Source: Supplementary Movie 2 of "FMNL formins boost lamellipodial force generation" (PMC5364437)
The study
The authors compare two related formins, FMNL2 and FMNL3, which are actin-assembly proteins found at the tip of lamellipodia. They study their activities on purified actin and their roles in migrating mouse melanoma cells and fibroblasts.

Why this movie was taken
It is part of the test-tube comparison of the two formins. There are no cells. Purified rabbit skeletal muscle actin (1 µM, 10% ATTO488- and 5% ATTO565-labelled) polymerizes in a coated flow chamber and is imaged by TIRF microscopy, which shows fluorescent actin close to the glass. Images are greyscale; the matching figure shows the ATTO565 (red) channel only. No profilin is added. Five panels, left to right: actin alone; + 10 nM FMNL2; + 10 nM FMNL3; + 100 nM FMNL2; + 100 nM FMNL3. The formins are C-terminal fragments (FMNL2 is the version called FMNL2-21P) and are not fluorescent. Each panel is 80 × 80 µm; scale bar 10 µm. One frame every 4 s; printed clock (min:s) from 00:00 to 09:20.

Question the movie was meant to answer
Does either formin, at either concentration, change the number of actin filaments or how they grow, compared with actin alone?

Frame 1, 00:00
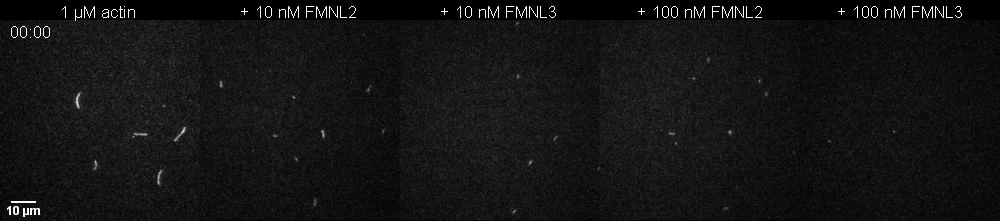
Purified actin is starting to polymerize in all five chambers, and the experiment asks how two formins alter that process. Actin monomers rarely assemble by themselves, because dimers and trimers fall apart before a stable nucleus forms. Once a nucleus exists, monomers add mainly at its fast-growing barbed end. Formin FH2 domains act as dimers that can stabilize nuclei and then stay on the barbed end as it grows, often slowing it. The neighbouring FH1 region normally delivers profilin-bound actin, but with no profilin here that route is off, so the test is of nucleation and FH2 gating. Filament number will report mainly nucleation, and the lengthening of individual filaments will report elongation.

Nucleation is still sparse everywhere. Actin alone has about five clear filaments, the longest roughly 6 µm, while the 10 nM formin and 100 nM FMNL2 chambers hold a handful of dots and very short filaments. With 100 nM FMNL3 only two faint specks stand out, probably tiny filaments or oligomers. At typical barbed-end rates in 1 µM actin, 6 µm takes several minutes, so the actin-alone reaction was probably already under way at clock zero. The shorter filaments beside formin could reflect slowed growth or just an earlier start of imaging, so neither formin's effect can be judged yet.

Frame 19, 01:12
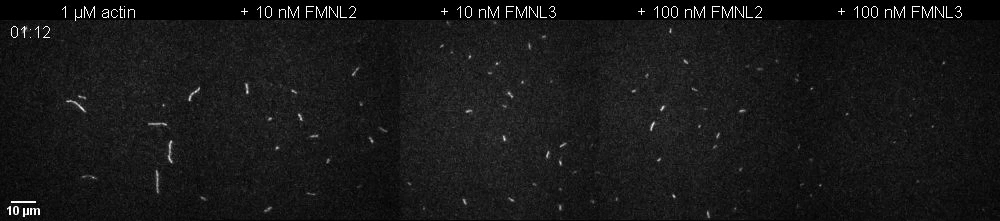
Both formins now seem to be raising the number of actin filaments. With actin alone, about five filaments have become only seven or eight, while the 10 nM FMNL3 and 100 nM FMNL2 chambers have gone from a handful to roughly twenty each. The 10 nM FMNL2 chamber has increased less. This fits FH2 dimers stabilizing nuclei, although some of the new filaments may have formed in solution and then settled onto the glass.

Actin alone sets the elongation baseline: individual filaments gained about 2–2.5 µm in 72 s, roughly 10–13 subunits per second, close to the known free barbed-end rate. At that rate its initial 6 µm filaments needed over three minutes, supporting an earlier start before clock zero. The filaments pivot and bend as they lengthen, so they are only loosely held.

Most filaments with formin are shorter, through recent birth, slower growth or both. With 100 nM FMNL3, only around ten faint specks have appeared and none clearly lengthens, which hints at strongly slowed elongation.

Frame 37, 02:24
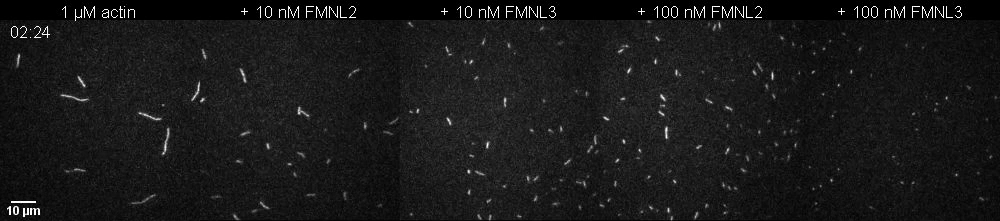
Nucleation has pulled clearly ahead of the control wherever formin is present, while actin alone mostly just lengthens what it already has. It still shows only about nine filaments, and its well-tracked ones gained roughly 2–2.5 µm in 72 s (10–13 subunits per second), so monomer is not yet limiting there.

At 10 nM, FMNL3 has reached 40 or more filaments against about 25 for FMNL2, suggesting FMNL3 nucleates more efficiently. FMNL2 at 100 nM has roughly 50 or more, so its effect rises with dose. In 10 nM FMNL2, one filament of about 3 µm barely lengthens while a neighbour grows closer to the control rate, probably a mix of formin-bound and free barbed ends.

With 100 nM FMNL3, faint specks have multiplied to 30 or more yet stay near the resolution limit. The sparse early field therefore did not mean weak nucleation; probably FH2 dimers hold most barbed ends nearly closed, although monomer use by unseen filaments or poor surface capture cannot be excluded.

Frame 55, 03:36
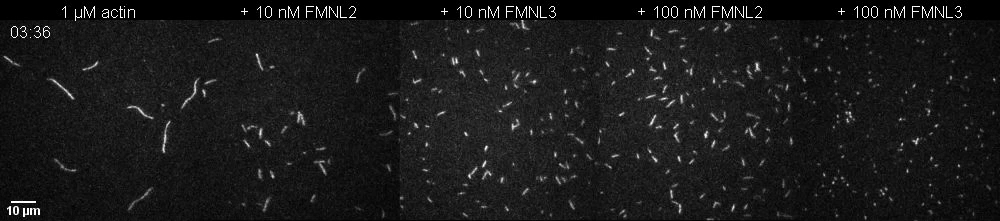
Formin-driven nucleation is still adding filaments steadily, while actin alone almost only elongates what it has. The control keeps about nine filaments, and its best-tracked ones gain roughly another 2 µm, to 12-13 µm, so free barbed ends are not yet short of monomer there. Two of them touched end to end and then parted, showing a passing contact rather than annealing.

FMNL3 at 10 nM has roughly doubled to 90 or so filaments, close to the 100 or more with 100 nM FMNL2, whereas 10 nM FMNL2 has only about 30. FMNL3 therefore looks several-fold, perhaps tenfold, more potent as a nucleator. With 100 nM FMNL2, most filaments remain about 1.5-4 µm long, partly because new short ones keep joining the population, so length alone does not prove slowed growth.

With 100 nM FMNL3, specks have risen to nearly 100 and brightened, yet almost none becomes a resolvable line. Even those present for over a minute stay tiny, which strengthens the case for barbed-end inhibition, although monomer depletion by unseen filaments in solution could contribute.

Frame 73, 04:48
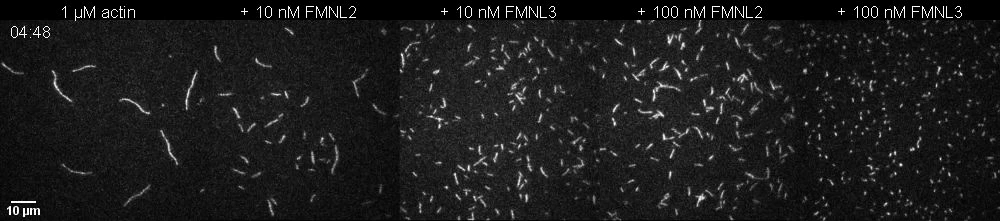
Both formins are still generating filaments, while actin alone mainly elongates its existing eight or nine. The control's longest have gained roughly another 2 µm, reaching about 15 µm, so its free barbed ends keep near their earlier rate and monomer is not yet limiting.

FMNL3 at 10 nM and FMNL2 at 100 nM have both climbed to roughly 150 or more filaments. Despite similar numbers, FMNL3's remain mostly about 2–3 µm while many of FMNL2's reach 3–5 µm, which suggests that FMNL3 also restrains elongation more, although recent births blur the comparison. In 100 nM FMNL2, a bent line near 15 µm comes from filaments of about 5 µm that lay separate at that spot 4 s earlier, so it is contact or overlap and not growth.

FMNL2 at 10 nM has only about 40, but several now reach 6–10 µm, consistent with free or only mildly slowed ends. With 100 nM FMNL3, nearly 200 specks are brighter yet still about 1 µm, so strong nucleation continues with little net elongation.

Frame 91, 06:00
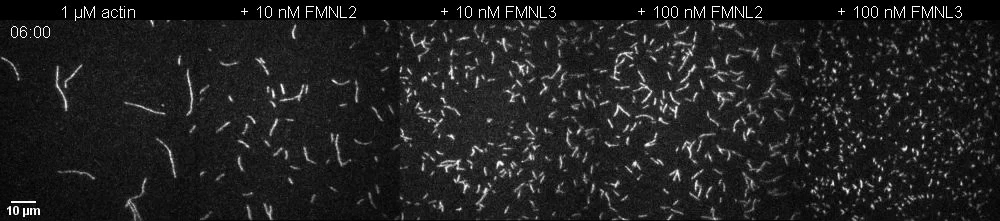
Nucleation continues wherever formin is present. Actin alone now also gains a few short filaments, for about thirteen in view, while its old ones extend to about 17–18 µm after gaining another 2 µm or so; its free barbed ends are not yet starved of monomer. Its new forked shapes are filaments meeting or crossing; with no Arp2/3 complex here, they are not branches.

FMNL3 at 10 nM and FMNL2 at 100 nM now each support roughly 200 or more filaments, while 10 nM FMNL2 has about 60. FMNL3 at the lower dose thus still matches a tenfold higher dose of FMNL2. FMNL3's filaments remain shorter overall than those with 100 nM FMNL2.

In 100 nM FMNL2, crowded filaments form V's and triangles that rearrange within seconds. The bent 15 µm line noted earlier did not persist, so it was transient contact and not stable joining.

With 100 nM FMNL3, 250 or more specks are present and some are becoming stubby rods of 1–1.5 µm. Elongation is therefore probably strongly slowed rather than completely blocked, although monomer depletion remains possible.

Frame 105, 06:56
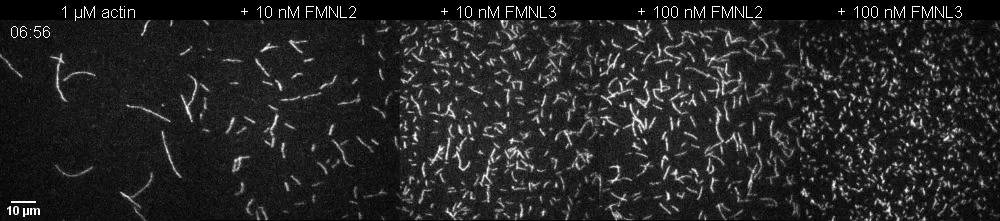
Both formins keep seeding filaments, but the populations are now also visibly lengthening. Actin alone has crept up to about fourteen filaments, several of them short newcomers, and its best-tracked old ones have added roughly another 1.5-2 µm in 56 s, to 18-19 µm. Free barbed ends therefore still grow near their early rate.

FMNL3 at 10 nM and FMNL2 at 100 nM each now support probably 250 or more filaments, FMNL3's still shorter overall, while 10 nM FMNL2 has about 65. One line there exceeds 10 µm, but small gaps show that it is a chain of separate filaments lying end to end and not one that grew so long.

With 100 nM FMNL3, more specks have become short rods of 1-2 µm. This supports slow, incomplete inhibition of elongation, although short filaments joining could contribute.

In 100 nM FMNL2, filaments stay gathered in one loose cluster for about half a minute while their angles change, which suggests crowding or weak contacts rather than rigid crosslinks.

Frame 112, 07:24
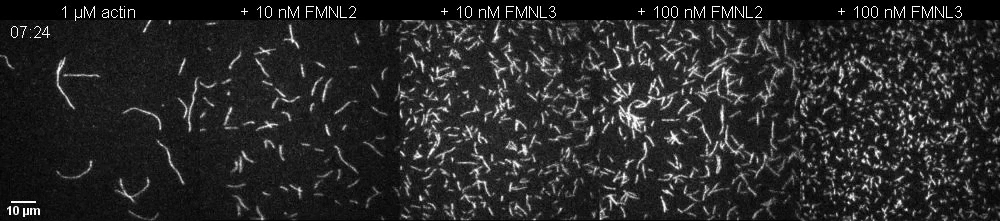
Nucleation and slow elongation continue in the formin chambers with no visible change of regime in these 28 s. Actin alone holds about fifteen filaments, and the gain of about 0.9 µm expected at its earlier rate is too small to separate from bending and pivoting.

The clearest change is in 100 nM FMNL2, where neighbouring filaments collect into a star-like group that persists for over 20 s and ends as a dense, curved knot. The filaments keep changing angle, so contacts are probably weak. Crowding or a sticky patch of glass could explain this; some related formins bundle actin, but one cluster cannot show that FMNL2 does. In 10 nM FMNL3, similar small groups form and disperse within seconds, which argues for chance contact there.

In 10 nM FMNL2, the end-to-end chain closes at 07:00 into what looks like one line of over 20 µm, shows overlaps and gaps again within 4-8 s, and ends as separate filaments. That is transient contact and not annealing. With 100 nM FMNL3, filaments remain dense specks and short rods, consistent with many ends growing slowly.

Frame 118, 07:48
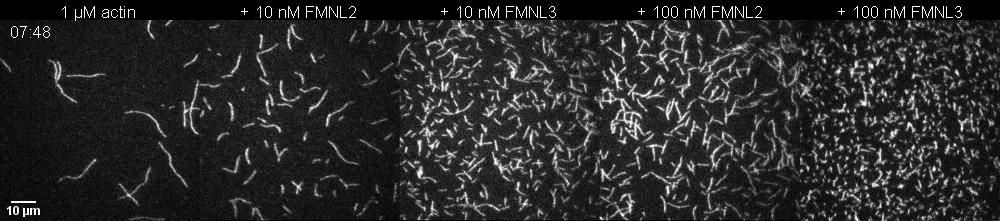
In 100 nM FMNL2, the crowded filaments loosen without leaving their site. The dense knot opens within about 12 s into separate, crossing filaments. These briefly gather side by side and then reopen into a loose mesh, while the small star beside it disperses. The filaments keep changing angle and partners, so rigid crosslinking or tight bundling by FMNL2 looks less likely. Because filaments linger at the same place, weak contacts or a locally sticky patch of glass remain possible alongside crowding.

The comparison of nucleation and elongation is otherwise unchanged. Actin alone keeps its few long filaments, and the roughly 0.8 µm they should gain at their earlier rate is lost in their bending. FMNL3 at 10 nM still matches the crowding of 100 nM FMNL2 with generally shorter filaments, far above 10 nM FMNL2. With 100 nM FMNL3, filaments remain dense specks and stubby rods, consistent with many nuclei whose barbed ends elongate slowly, though monomer depletion is not excluded.

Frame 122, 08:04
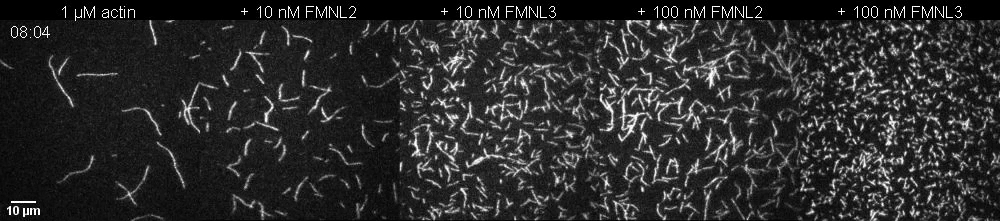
Elongation shows no measurable change in these 16 s: at the earlier control rate a free barbed end would add only about 0.5 µm, and thermal motion hides that. With actin alone, one filament of about 16 µm slides roughly 4 µm further along its own axis, well clear of the pair it had touched like a fork. That supports reading such forks as contacts rather than branches, and shows how loosely the surface holds even long filaments. A new, very short filament also appears at 08:00 in open space there, by fresh nucleation or arrival from solution.

In 100 nM FMNL2, the loose mesh stays at the same site while its filaments change angles and partners every few seconds, ending as a more open set of crossings. A separate star-like group now appears elsewhere in the same chamber, so one sticky patch of glass is a less complete explanation; crowding with brief, weak contacts fits better. A side-by-side cluster in 10 nM FMNL3 suggests this is not unique to FMNL2. With 100 nM FMNL3, filaments are still dense, short rods.

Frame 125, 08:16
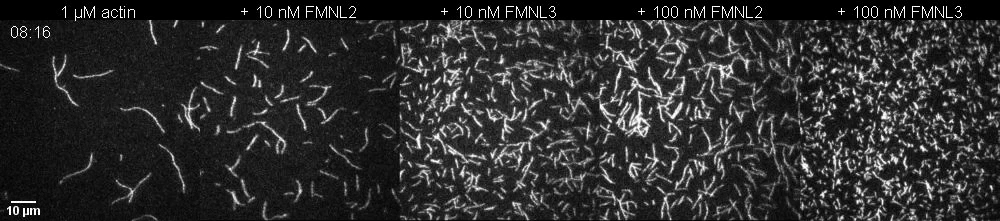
Growth of established filaments over these 12 s is too small to see, so the visible change is mostly how filaments meet and part. At the control rate a free end adds only about 0.4 µm. With actin alone, a second tiny speck appears at 08:08 beside the upper fork, so new filaments still enter this field, one at a time.

In 100 nM FMNL2, the filaments of the loose mesh open into curved crossings, align, then gather again into a dense fan of side-by-side filaments. This site thus loosens and regathers repeatedly. Such recurrence keeps weak contacts or a locally sticky surface as explanations alongside crowding, while the separate star-like group disperses.

In 10 nM FMNL2, several filaments line up into a bent, hooked line well over 10 µm long, which must be contact or overlap rather than elongation. With 100 nM FMNL3, short rods also form side-by-side rows and end-to-end chains that reshuffle within seconds. Grouping thus accompanies high filament density with either formin, but the rods themselves stay short, as expected if their barbed ends elongate slowly.

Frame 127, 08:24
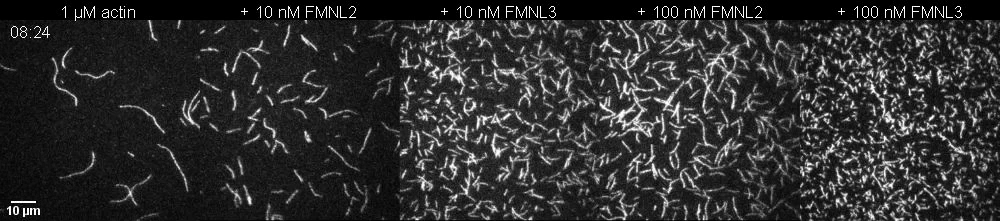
Filaments in every chamber keep rearranging through thermal motion, while nucleation and elongation show no measurable change. In 8 s a free barbed end at the control rate would add only about 0.3 µm. With actin alone, the short arm of the upper fork comes away from its long partner, more evidence that these forks are contacts. Another pair stays crossed, so contacts can last many seconds even without formin.

In 10 nM FMNL2, the long hooked line breaks up into separate short filaments within about 4 s, confirming that it was chance alignment rather than growth or annealing. In 100 nM FMNL2, the dense fan opens into crossings and then a smaller, slanted group at the same site, so some local stickiness remains possible. In 10 nM FMNL3, filaments only a few micrometres long meet as a ring 4–5 µm across, too large for any one of them to form, absent 4 s earlier. With 100 nM FMNL3, filaments remain dense, short rods, still consistent with slow barbed-end growth.

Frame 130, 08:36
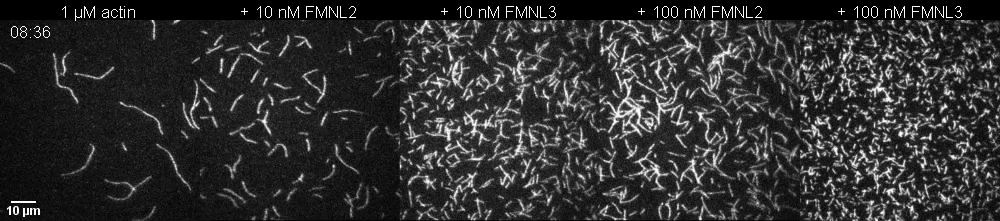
In the 12 s to 08:36, the filaments mainly change partners, while nucleation and elongation show no measurable change; a free barbed end at the control rate would add only about 0.4 µm. In 10 nM FMNL3, the ring disperses within 4 s, then open polygons and a narrow loop form elsewhere from short filaments, supporting chance contact over a formin-built structure.

Mobility differs with length. The control's long filaments mostly bend in place, and its lower pair stays crossed, whereas most short filaments in 10 nM FMNL3 cannot be followed between frames. Shorter filaments diffuse and rotate faster and probably have fewer surface attachments, so this mobility may follow indirectly from abundant nucleation and restrained growth.

In 100 nM FMNL2, filaments again converge into a dense, curved tangle at the recurrent site, keeping local stickiness or weak contacts plausible alongside crowding. With 100 nM FMNL3, filaments remain dense, short rods, still consistent with slow barbed-end growth.

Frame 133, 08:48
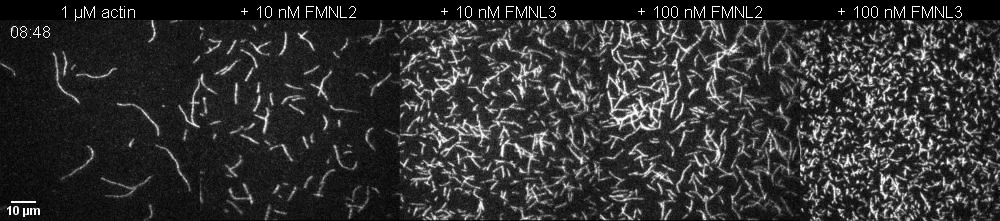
The filaments mostly exchange contacts over these 12 s, with no measurable change in nucleation or elongation; a free barbed end at the control rate would add only about 0.4 µm.

With 100 nM FMNL3, a jagged, continuous line roughly 15 µm long appears within 4 s and is gone 4 s later, with only short rods left in its place. Growth cannot be that fast, so the rods probably lined up end to end by chance, although a long filament from solution briefly touching the glass is possible. The rods themselves remain mostly 1–2 µm, still consistent with abundant nuclei whose barbed ends elongate slowly.

With actin alone, the tiny filament that began as a speck at 08:08 is now nearly 2 µm long. It probably forms the bridge seen at 08:44 between the short upper filament and its neighbour, and at 08:48 it stands free of both. The lower pair stays crossed, so formin is not needed for either brief or lasting contacts. In 100 nM FMNL2, the recurrent tangle loosens, partly aligns into curved rows and gathers again, keeping a locally sticky surface or weak contacts plausible.

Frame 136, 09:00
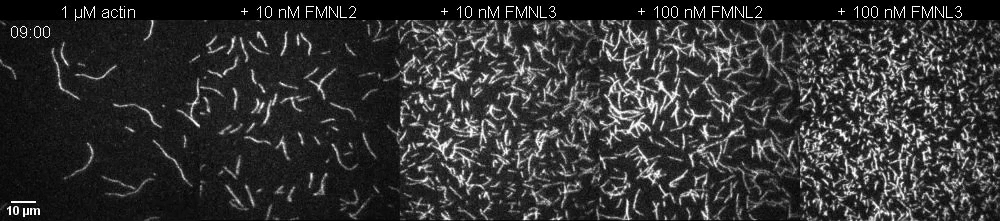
Filaments keep meeting and parting over these 12 s, while nucleation and elongation show no measurable change; a free barbed end at the control rate would add only about 0.4 µm.

Chance alignment now shows at both FMNL2 doses. At 10 nM, filaments join into a curved line of more than 15 µm that is separate pieces again 4 s later. At 100 nM, a line of roughly 25–30 µm, longer than any control filament, comes and goes as quickly. Growth cannot do this, so apparent length in a crowded chamber overstates elongation. The recurrent FMNL2 tangle ends as curved, side-by-side rows at the same site, so local stickiness or weak contacts remain possible.

With 100 nM FMNL3, chains several micrometres long keep re-forming with new shapes in one region, which favours aligned rods, although a few annealed filaments moving there cannot be excluded. Most filaments are still short rods, consistent with abundant nuclei and slow barbed-end growth. In actin alone, the lower pair stays crossed.

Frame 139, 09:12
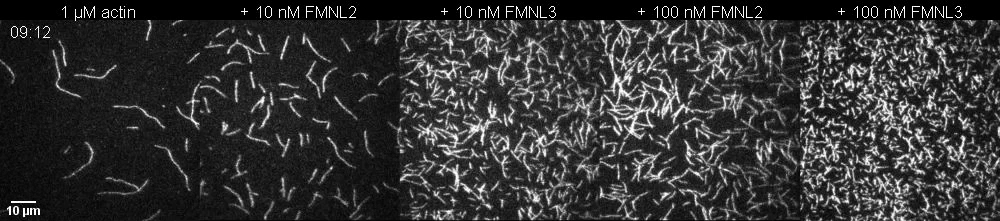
Most of the change over these 12 s is still filaments moving, since a free barbed end at the control rate would add only about 0.4 µm. One event bears on filament counts: with actin alone, a short filament of about 2 µm appears within 4 s near a long curved one and remains nearby. It is far too long to have nucleated and grown in that time, so it probably drifted into the imaged layer from solution. Surface counts therefore include arrivals as well as births at the glass. By contrast, the filament first seen very short at 08:00 has gained about 2.5–3 µm since, near the rate of the old ones, so young free ends grow normally here. The control's lower pair remains in contact.

With 100 nM FMNL3, short rods still dominate, but one line of roughly 8–9 µm holds nearly the same place and shape for at least 4 s. That makes chance alignment less likely for it; it may be a real longer filament, annealed or grown from a free end. In 100 nM FMNL2, the recurrent cluster opens, then gathers into radiating crossings, so weak contacts or local stickiness remain possible.

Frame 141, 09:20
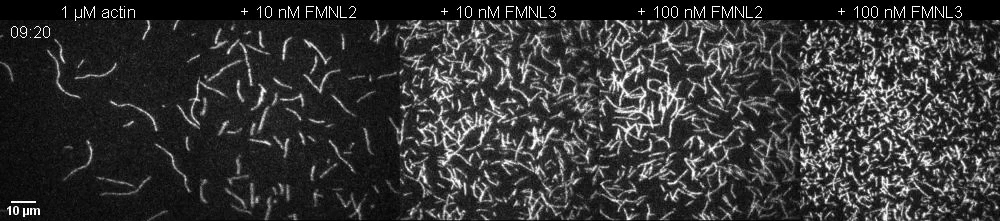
The comparison ends with nucleation set apart by formin and dose; in these last 8 s a free barbed end would add only about 0.3 µm, so the visible change is thermal motion. With actin alone, the roughly 2 µm newcomer pivots but stays nearby, so it is weakly held by the surface.

With 100 nM FMNL3, jagged lines form and are gone within 4 s, and none can be followed across the interval, leaving annealing unresolved. In 100 nM FMNL2, the recurrent cluster fans out, then reopens as a mesh.

Overall, both formins multiply filaments: about 20 with actin alone, about 80 with 10 nM FMNL2, and hundreds in the other three chambers. FMNL3 does at 10 nM about what FMNL2 does at 100 nM, consistent with more efficient nucleation. Many hundreds of short rods with 100 nM FMNL3 hold several times more visible polymer than the control's few filaments of up to about 24 µm, so assembly is strongly promoted overall. Their shortness probably reflects slowed barbed ends, but recent birth and monomer use by unseen filaments may contribute.

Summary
Purified actin rarely nucleates alone but elongates readily from free barbed ends, and the formin chambers shift assembly toward many short filaments. At 00:00 every chamber is sparse. The control's filaments are already up to about 6 µm, so polymerization began earlier. By 04:48 actin alone still has only eight or nine filaments, the longest near 15 µm; by 09:20 slow births and arrivals bring it to about 20, the longest near 24 µm. That near-steady growth of roughly 12 subunits per second suggests little monomer depletion there. Meanwhile 10 nM FMNL3 and 100 nM FMNL2 reach about 150 filaments each at 04:48 and hundreds by the end, while 10 nM FMNL2 rises only to about 80. With 100 nM FMNL3, faint specks multiply to nearly 200 by 04:48, become stubby rods from about 06:00, and fill the field with mostly 1–2 µm filaments. Crowded filaments repeatedly meet and part through thermal motion, so long lines that appear and vanish within seconds are contacts, not growth. FH2 dimers probably stabilize nuclei and slow barbed ends they occupy.

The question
The movie answers clearly for filament number and partly for growth. Both formins increase filaments, FMNL2 dose-dependently; 04:48 and 07:48 show this best. FMNL3 at 10 nM roughly matches 100 nM FMNL2, suggesting a several-fold to tenfold potency advantage. At 100 nM, FMNL3's filaments are the most numerous but shortest, and specks lasting over a minute by 03:36 had barely lengthened, whereas control filaments gain about 2.4 µm in 72 s, even one newly seen at 08:00. Elongation is therefore probably strongly slowed. At the other doses some filaments followed for minutes are also slow, but population averages are less certain because new births, filament arrivals, overlaps and monomer use affect length. The formins are invisible, starting times may differ, and each condition is one field, so replicates and tracked growth rates are needed.

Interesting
First, at similar crowding (04:48), 10 nM FMNL3 filaments look shorter than those with 100 nM FMNL2. FMNL3 may both nucleate better and hold barbed ends more closed. Moderate confidence; track barbed-end growth from preformed seeds across formin doses.

Second, in 10 nM FMNL2, two filaments stay about 3 µm long for three to four minutes from 00:00 while others in the same chamber gain roughly 1.4–1.9 µm in 72 s. Different birth times cannot explain a filament that stops lengthening, so nearly closed formin-bound ends and free ends probably coexist. Moderate confidence in the two behaviours, low in their cause; image labelled FMNL2 with actin and compare growth before and after it dissociates.

Third, in 100 nM FMNL2, filaments gather and reopen at one site from about 07:00 to 09:20, and that site stays more densely covered than any comparable spot in the other crowded chambers. This suggests weak FMNL2-mediated contacts, crowding or sticky glass. Low confidence in a formin effect, since briefer groups appear with FMNL3, a control pair stays crossed for many seconds, and uneven illumination may exaggerate the density. Add FMNL2 to preformed filaments at matched density on fresh coatings, and test bundling by low-speed sedimentation.

